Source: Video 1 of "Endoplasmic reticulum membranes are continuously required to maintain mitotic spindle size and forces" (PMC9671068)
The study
The authors use microinjection and live confocal imaging in Drosophila syncytial embryos, where many nuclei divide in a shared cytoplasm, to study the endoplasmic reticulum (ER) and its relation to the mitotic spindle.

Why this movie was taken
It is part of the basic description of the ER during nuclear divisions, with no ER-disrupting or cell-cycle-arresting protein injected. Two panels, side by side, each show an embryo with a different ER marker in green. Left (labelled EYFP-ER): ERsp-EYFP–KDEL, a fluorescent protein kept in the ER lumen, reporting the whole ER. Right (labelled GFP-Rtnl1): Rtnl1–GFP, an ER membrane-shaping protein, used to report where ER membrane is being reshaped. In both, red is histone H2B–mRFP1 (chromatin) and magenta is microinjected Alexa Fluor 647-labelled tubulin (microtubules). Frames are 30 s apart; the printed clock (min:s, relative to injection) runs from 00:00 to 07:00. Scale bar 10 µm. Whether each frame is one plane or a projection is not stated.

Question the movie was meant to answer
Where is each ER marker relative to the chromatin and microtubules, and does its distribution change during the nuclear division cycle?

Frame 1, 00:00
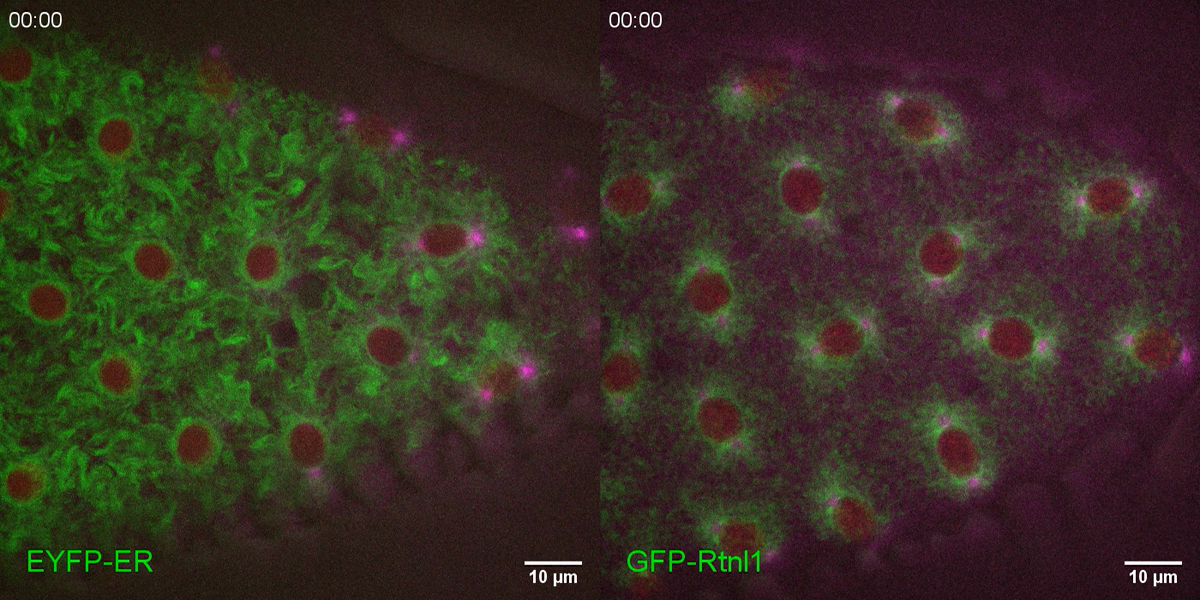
These are syncytial Drosophila embryos, in which many nuclei share one cytoplasm and divide almost together in rapid cycles driven by Cdk1–cyclin, without cytokinesis. The ER is one continuous membrane system that includes the nuclear envelope. It cannot be made anew for each nucleus, so it has to be remodelled and shared out with each division. In this system, the envelope is known to open mainly near the spindle poles while membrane persists around the spindle. The movie asks whether the whole ER (lumenal KDEL marker) and the curvature-promoting reticulon Rtnl1 follow the spindle in the same way.

Both embryos appear to be in late interphase or early prophase. The nuclei are still round to oval with fairly even histone signal and exclude the ER markers and tubulin, so the envelopes are probably intact. Many have two centrosomes on opposite sides, already separated, but no spindle has formed. The lumenal marker fills the cytoplasm between nuclei as curved, sheet-like profiles and outlines each nucleus. Rtnl1 is already more selective: it is enriched around the nuclei, most strongly beside the centrosomes, with only a faint, fine network farther away. This probably reflects microtubule asters gathering Rtnl1-rich membrane, though one frame cannot show transport.

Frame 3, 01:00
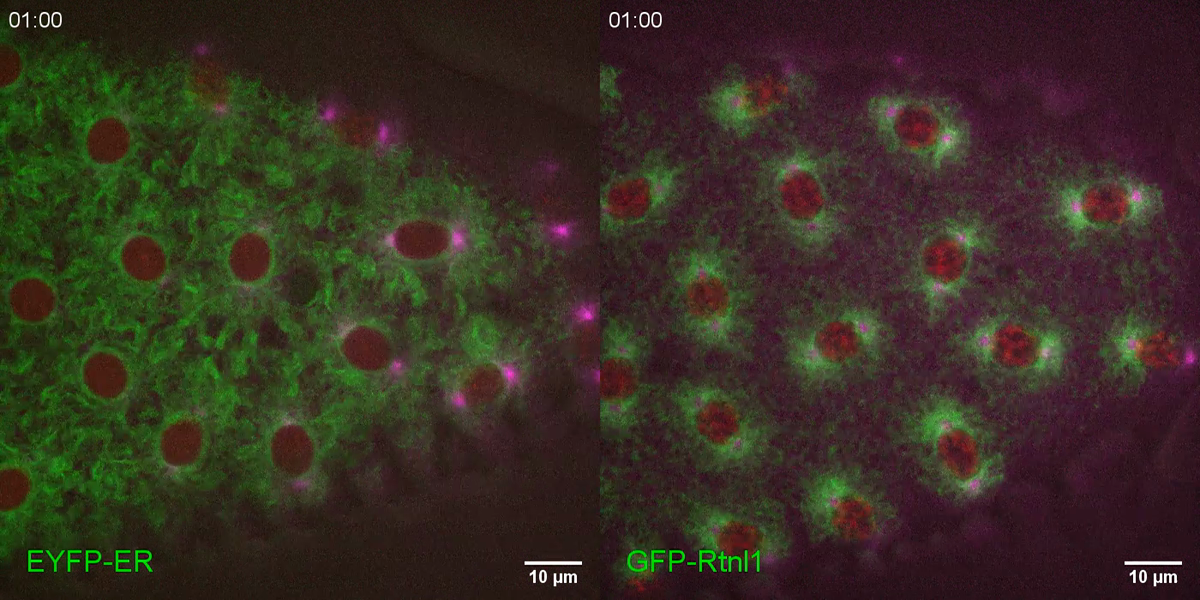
The two embryos are preparing for mitosis but are slightly out of step. In the Rtnl1 embryo, chromatin has gone from nearly even to clumped with dark gaps, so its chromosomes are condensing in prophase, probably through rising Cdk1 activity and condensin. In the lumenal-marker embryo, histone is still smooth while nearly all nuclei have enlarged, their cross-section growing by about 30%, which fits continued import through an intact envelope before condensation; a small focus shift could add to this. Neither embryo shows tubulin or ER entering the nuclei, so spindle assembly inside them has not begun.

ER is already reorganising while the envelopes remain closed. Rtnl1 has become denser beside the centrosomes but not along the sides of the nuclei, supporting gathering of Rtnl1-rich membrane at the asters. Dynein could contribute at this stage: in other work, inhibiting it disturbed Rtnl1 build-up at the envelope before breakdown but not its later polar localisation (PMC6932760). The lumenal marker still fills the cytoplasm, but its long curved profiles look shorter and more broken up. Because the embryos differ in stage, the contrast between markers is not purely a marker difference.

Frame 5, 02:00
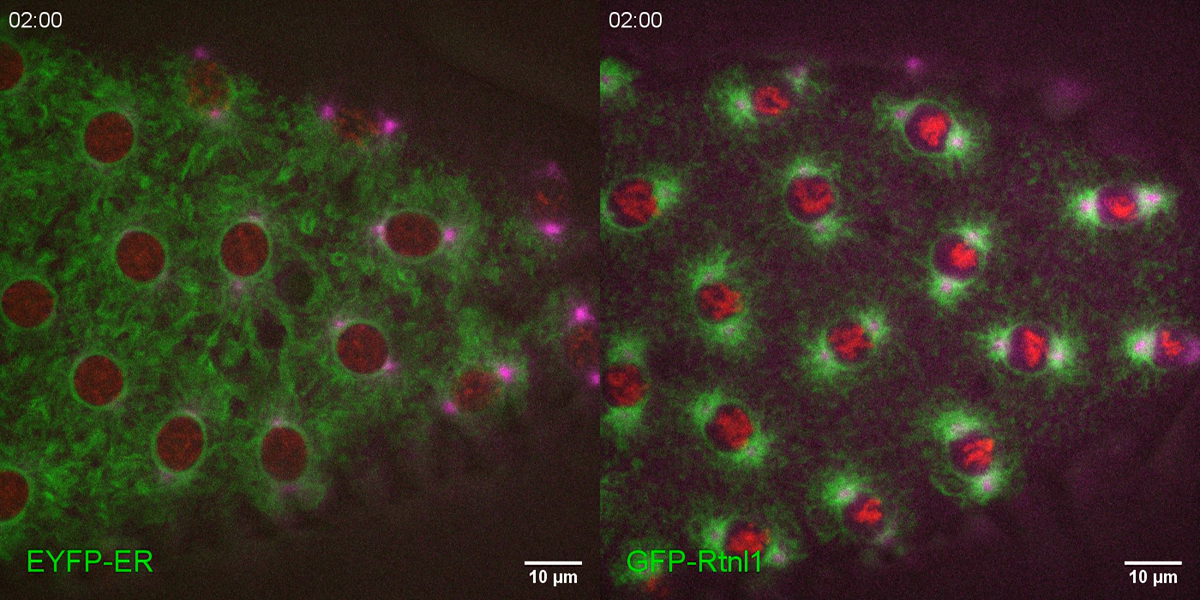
The Rtnl1 embryo is moving from prophase into early prometaphase. Its chromosomes have condensed into bright, compact clumps and, mostly in the last 30 s, pulled away from the nuclear rim. In most nuclei the cleared nucleoplasm has lost its histone haze and now carries diffuse tubulin at or above the cytoplasmic level; the rise began about 01:30 in nuclei nearest the embryo's tip, while the few farthest from it still hold slightly less tubulin than the cytoplasm. The envelope is therefore probably becoming permeable in a tip-first order, admitting tubulin for spindle assembly. A thin Rtnl1-labelled rim still surrounds many nuclei, so permeability is gained without the membrane dispersing. Rtnl1 has also become denser in caps over both centrosomes, with strands fanning outward, which strengthens the case for aster-guided gathering.

The lumenal-marker embryo lags. Its nuclei have swollen further and still exclude tubulin, but their histone is turning granular, most clearly near the embryo's edge, as condensation begins there. Its ER outlines the nuclei more distinctly yet still fills the cytoplasm, without comparable polar caps.

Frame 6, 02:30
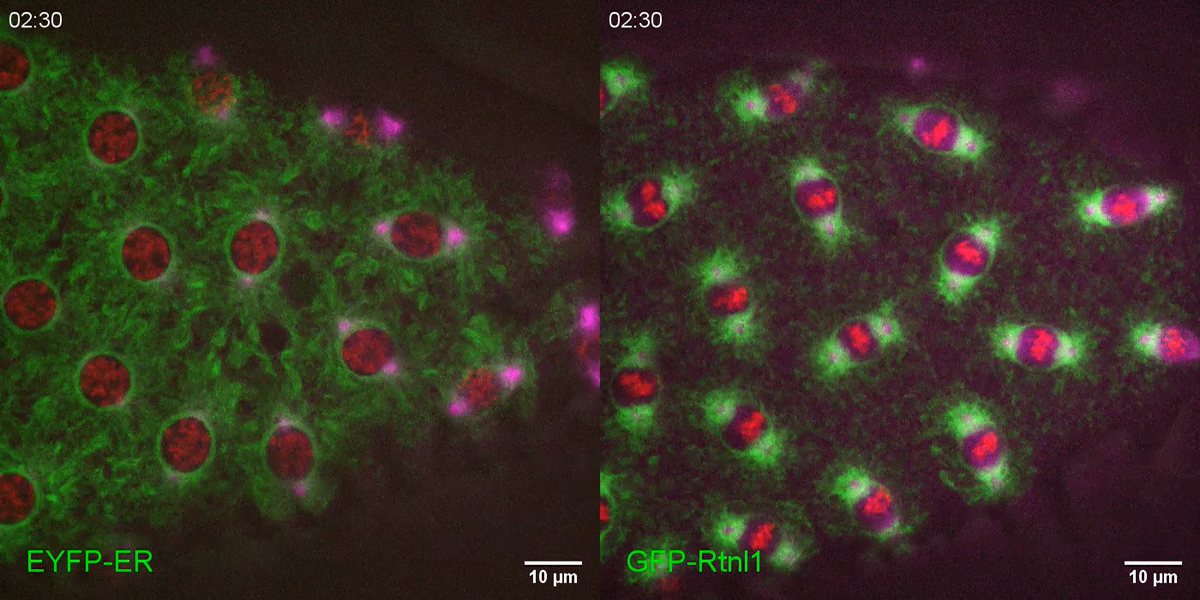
Both embryos are now opening their nuclei to tubulin. The Rtnl1 embryo is in prometaphase: nuclear tubulin has risen to nearly twice the cytoplasmic level, strengthening the case that the envelopes became permeable. Soluble tubulin is known to concentrate in the nuclear space at this stage in fly embryos, about 1.6-fold (reviewed in PMC11222656); here, it cannot be separated from short microtubules. The chromosomes have compacted further into clumps that lie between the poles, many already wider across the spindle axis than along it, probably through early kinetochore-microtubule attachments. Nuclei near the embryo's tip and edge hold more tubulin than interior ones, suggesting that mitotic entry spreads inward.

Rtnl1 has condensed into brighter caps around each centrosome, while the surrounding strands are sparser and thin lateral rims remain. This fits continued gathering of membrane or Rtnl1 at the poles.

In the lumenal-marker embryo, histone is granular in nearly all nuclei and the asters are stronger. Tubulin has just begun to enter, reaching or slightly exceeding the cytoplasmic level inside nuclei and most clearly near the tip, about 30 s after the Rtnl1 embryo. ER still fills the cytoplasm; its polar enrichment is only beginning, without comparable caps.

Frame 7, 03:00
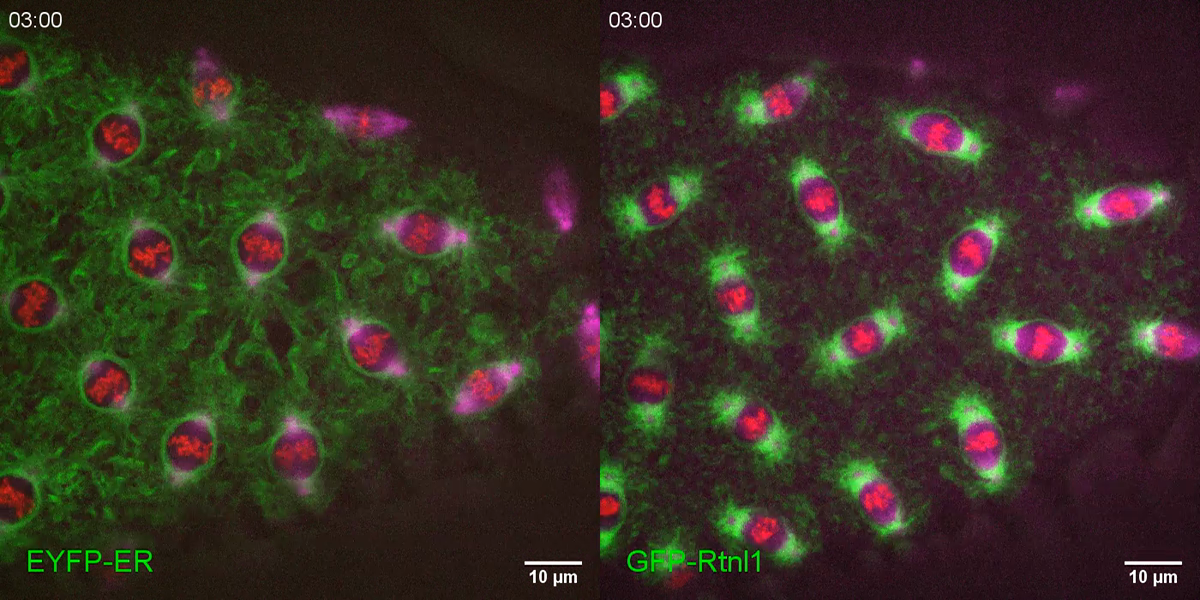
The lumenal-marker embryo has now broken into prometaphase. Within 30 s its chromosomes have condensed into discrete clumps, many already forming ragged bands across the spindle axis, the nucleoplasmic histone haze has cleared, and nuclear tubulin has climbed from about the cytoplasmic level to roughly twice it. Tubulin is strongest near the embryo's tip and edge, where spindle-shaped arrays already span the chromatin. Tubulin entry, condensation and early congression therefore follow one another within about a minute, and the tip- and edge-first order appears in both embryos, supporting an inward-spreading mitotic wave. A lumenal-ER rim persists around the nuclei, with growing enrichment at the poles.

The Rtnl1 embryo is advancing spindle assembly. Tubulin has risen further inside many spindle envelopes, several of which have become more spindle-shaped, probably as microtubules push and focus toward the poles. Chromosomes remain gathered in band-like clumps between the poles. Rtnl1 hugs the poles and tapers along the envelope's sides.

The lumenal-marker embryo now roughly matches the Rtnl1 embryo at 02:30, yet its ER still fills the cytoplasm. Stage alone thus probably cannot explain Rtnl1's stronger polar bias.

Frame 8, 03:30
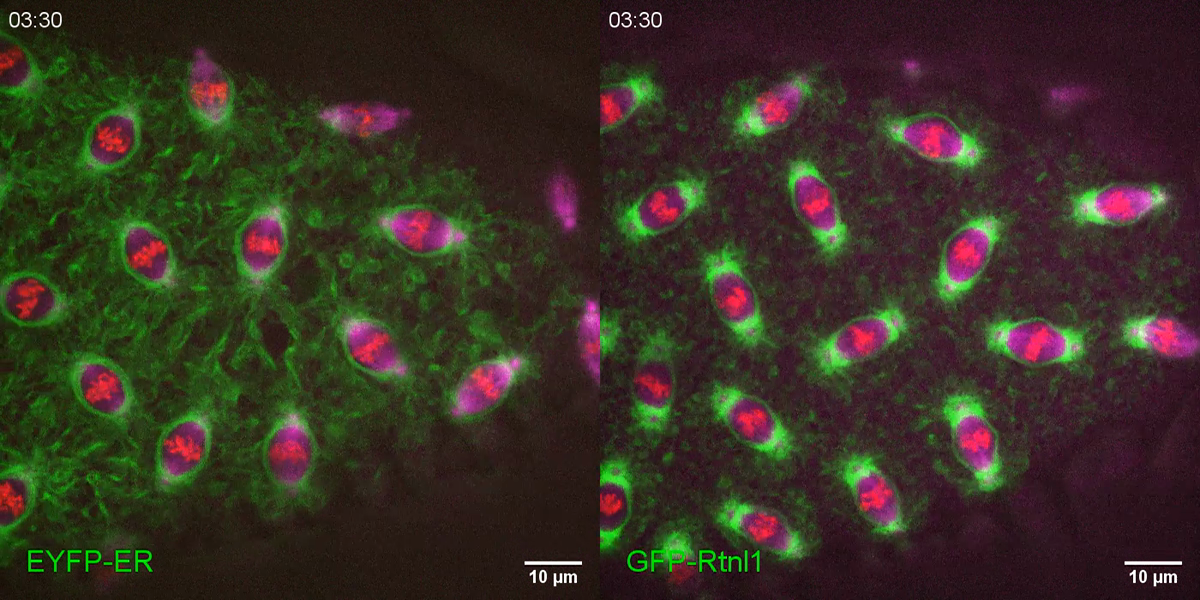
Both embryos are converting round nuclei into spindles inside a persisting ER envelope. The lumenal-marker embryo changes most in shape: interior nuclei that were nearly round 30 s ago are now oval or lemon-shaped along the centrosome axis, and nuclear tubulin has reached about three times the cytoplasmic level. Growing microtubules are probably stretching the permeable but still membrane-bound compartment, though pulling on the centrosomes could contribute. Its chromosomes now lie in bands across nearly every spindle, about half as deep along the axis as they are wide, so alignment is well advanced although the bands are ragged.

In the Rtnl1 embryo, the less advanced interior spindles are catching up, their tubulin-filled spaces lengthening toward the centrosomes while the chromosomes stay gathered in looser bands. Rtnl1 forms denser, more compact polar caps, with shorter outward strands, and wraps farther along the spindle shoulders. The thin lateral rim remains, so spindle growth reshapes the membrane without dispersing it.

The lumenal marker strengthens mainly at the poles, by about a quarter in 30 s, and less along the sides, but much ER stays between spindles as finer, more thread-like profiles. General ER thus also gathers at the poles, while Rtnl1 remains more polar.

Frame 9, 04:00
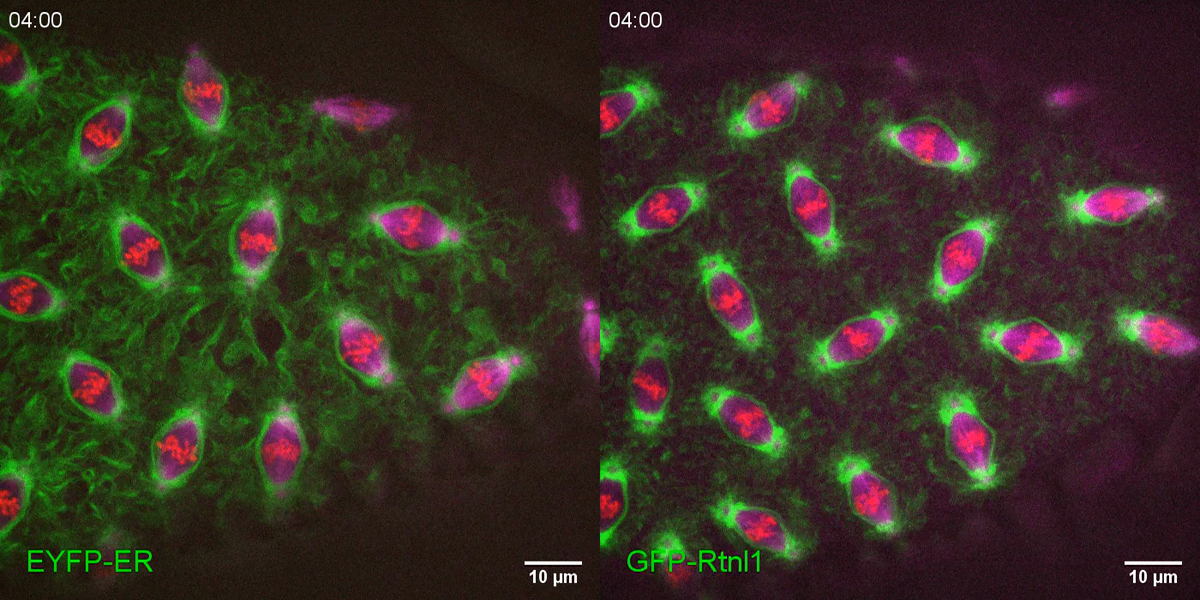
The lumenal-marker embryo holds its aligned chromosomes while its spindles become properly bipolar. Several nuclear spaces that were oval 30 s ago now taper to points at both centrosomes, and the spindles have lengthened slightly to about 16 µm, while spindle tubulin has stopped rising. The chromosomes remain in ragged bands across the axis, much as 30 s earlier, probably held there by balanced kinetochore attachments and polar ejection forces. This is late prometaphase or early metaphase, without tight plates.

Its ER is tapering with the spindle: the lumenal rim looks thicker and more continuous, with still more signal at the poles, now about four times the cytoplasmic level against twofold at 00:00, where some cytoplasmic strands converge. Astral microtubules probably organise these strands, though plenty of ER remains between spindles.

The Rtnl1 embryo changes less. Several of its envelopes become more angular, widest around the chromosomes, while the polar caps hold their position and strength at about ten times the cytoplasmic level. Rtnl1 gathering therefore seems to be levelling off as these spindles near metaphase. With the stages now closer, Rtnl1's stronger polar bias still holds.

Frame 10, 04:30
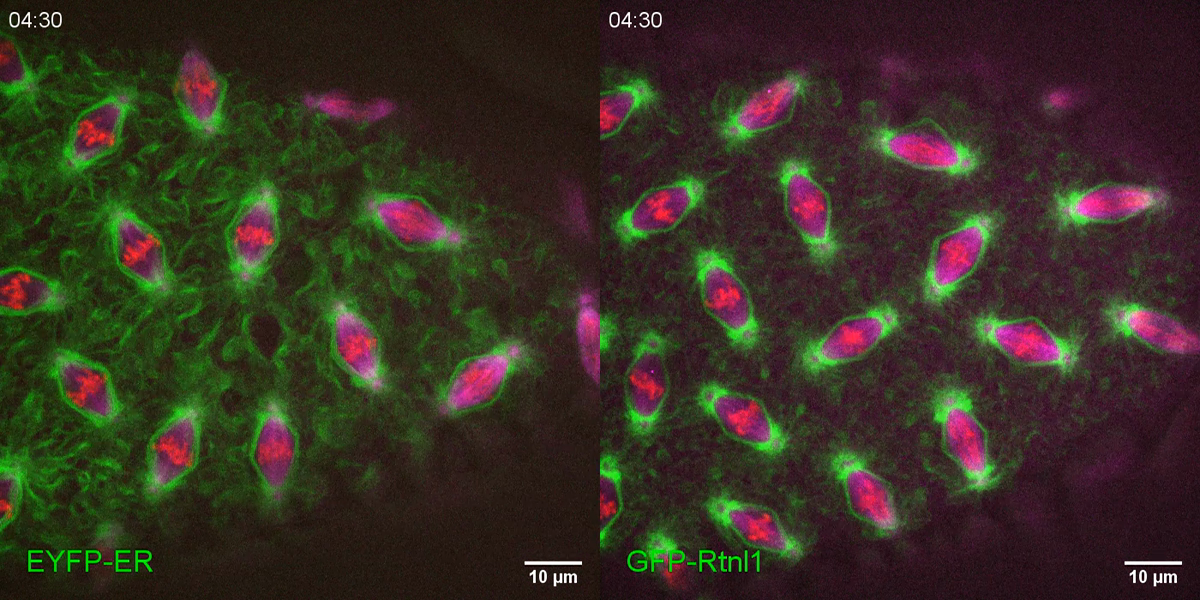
Both embryos now span metaphase and what looks like the first anaphase onset. In the Rtnl1 embryo, tubulin draws into denser, fibrous bodies narrower than their envelopes, leaving a gap beside the equator of several spindles. The thin Rtnl1 rim becomes straight-sided with a blunt equatorial corner, as though stretched between the poles. Microtubule bundling probably compacts the spindle, while a flexible membrane anchored at its poles is held under tension.

In spindles near the tip and edge of both embryos, histone changes from a band across the axis to a diffuse, streaky signal along the spindle. Tip- and edge-first anaphase onset could explain this, but no two separated chromosome sets are visible, and a different optical level through these spindles could look the same. Interior chromosomes stay in bands across the axis.

The lumenal rim also becomes crisper and more angular, so this remodelling involves the general spindle envelope. Polar enrichment has levelled off in both markers: Rtnl1 caps remain similarly strong, and lumenal ER at the poles no longer increases while still filling the cytoplasm.

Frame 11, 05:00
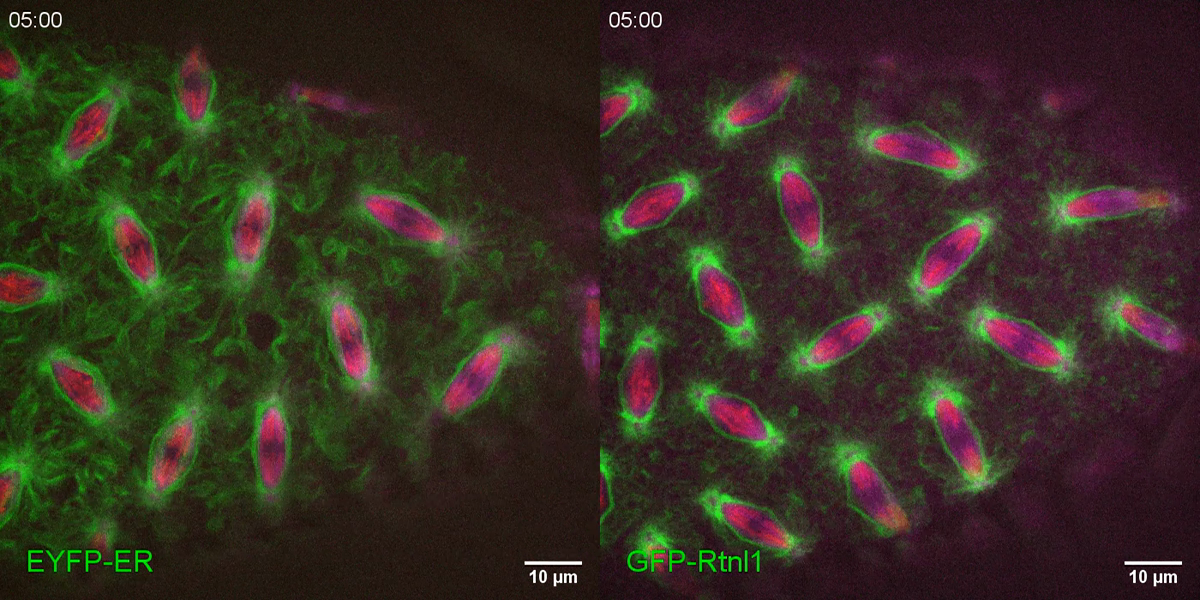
Both embryos have entered anaphase. In most spindles the chromosomes have split into two streaky sets lying toward opposite poles, with a histone-poor gap between them. This fits APC/C activation and separase cutting cohesin, after which kinetochore microtubules shorten. Spindles lengthen only slightly, so most of the movement so far is probably anaphase A. The gaps are clearest near the embryo's tip and edge, while several interior spindles have barely separated sets. This now favours tip- and edge-first anaphase onset for the streaks at 04:30. The lumenal-marker embryo has essentially caught up, its chromosomes having passed from ragged bands to anaphase without a tight plate being seen.

The chromosomes separate inside a persisting ER envelope. Its equatorial corners soften and it becomes slimmer, probably as the spindle narrows and lengthens. Rtnl1 remains polar, but its caps look less compact and frayed outward and have dimmed by nearly a fifth, while the lateral rim keeps its strength, perhaps an early loosening as Cdk1 activity falls. The lumenal marker also weakens at the poles, so the loosening is shared by general ER. It still encloses the spindles and fills the cytoplasm, so Rtnl1's stronger polar bias persists with both embryos at similar stages.

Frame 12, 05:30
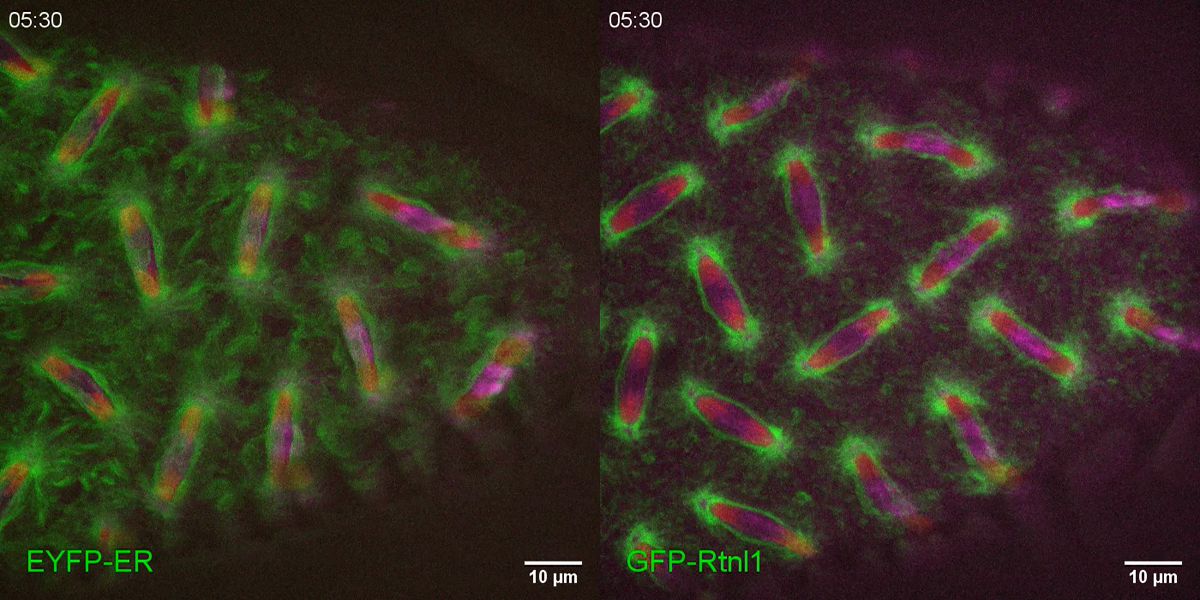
Both embryos are now in mid-to-late anaphase, with tip and edge spindles still ahead. Interior spindles in the Rtnl1 embryo that had barely split 30 s ago now have two clear chromosome sets near the poles, so the anaphase wave has passed inward. Many spindles have also lengthened by roughly a tenth, suggesting that anaphase B, the sliding apart of midzone microtubules, is adding to poleward chromosome movement. Tubulin now stands out between the sets, most strongly near the tip and edge, as the central spindle forms.

In the Rtnl1 embryo, the ER envelope narrows around this midzone without breaking up. Rtnl1 caps have broadened into fuzzy collars around the poles and outer chromosomes, while the lateral rim is softer and closer to the spindle, supporting the loosening suggested at 05:00. Rtnl1 overlaps some chromosome sets at the poles, perhaps as membrane begins to cover chromatin, although out-of-focus ER could look similar.

Nuclei in both embryos have begun to shift toward the embryo's tip, by about 1–2 µm. In the lumenal-marker embryo the spindles appear doubled by this motion, so the marker's haze and its overlap with chromatin cannot be read as remodelling. It still fills the cytoplasm, and Rtnl1 remains more selective.

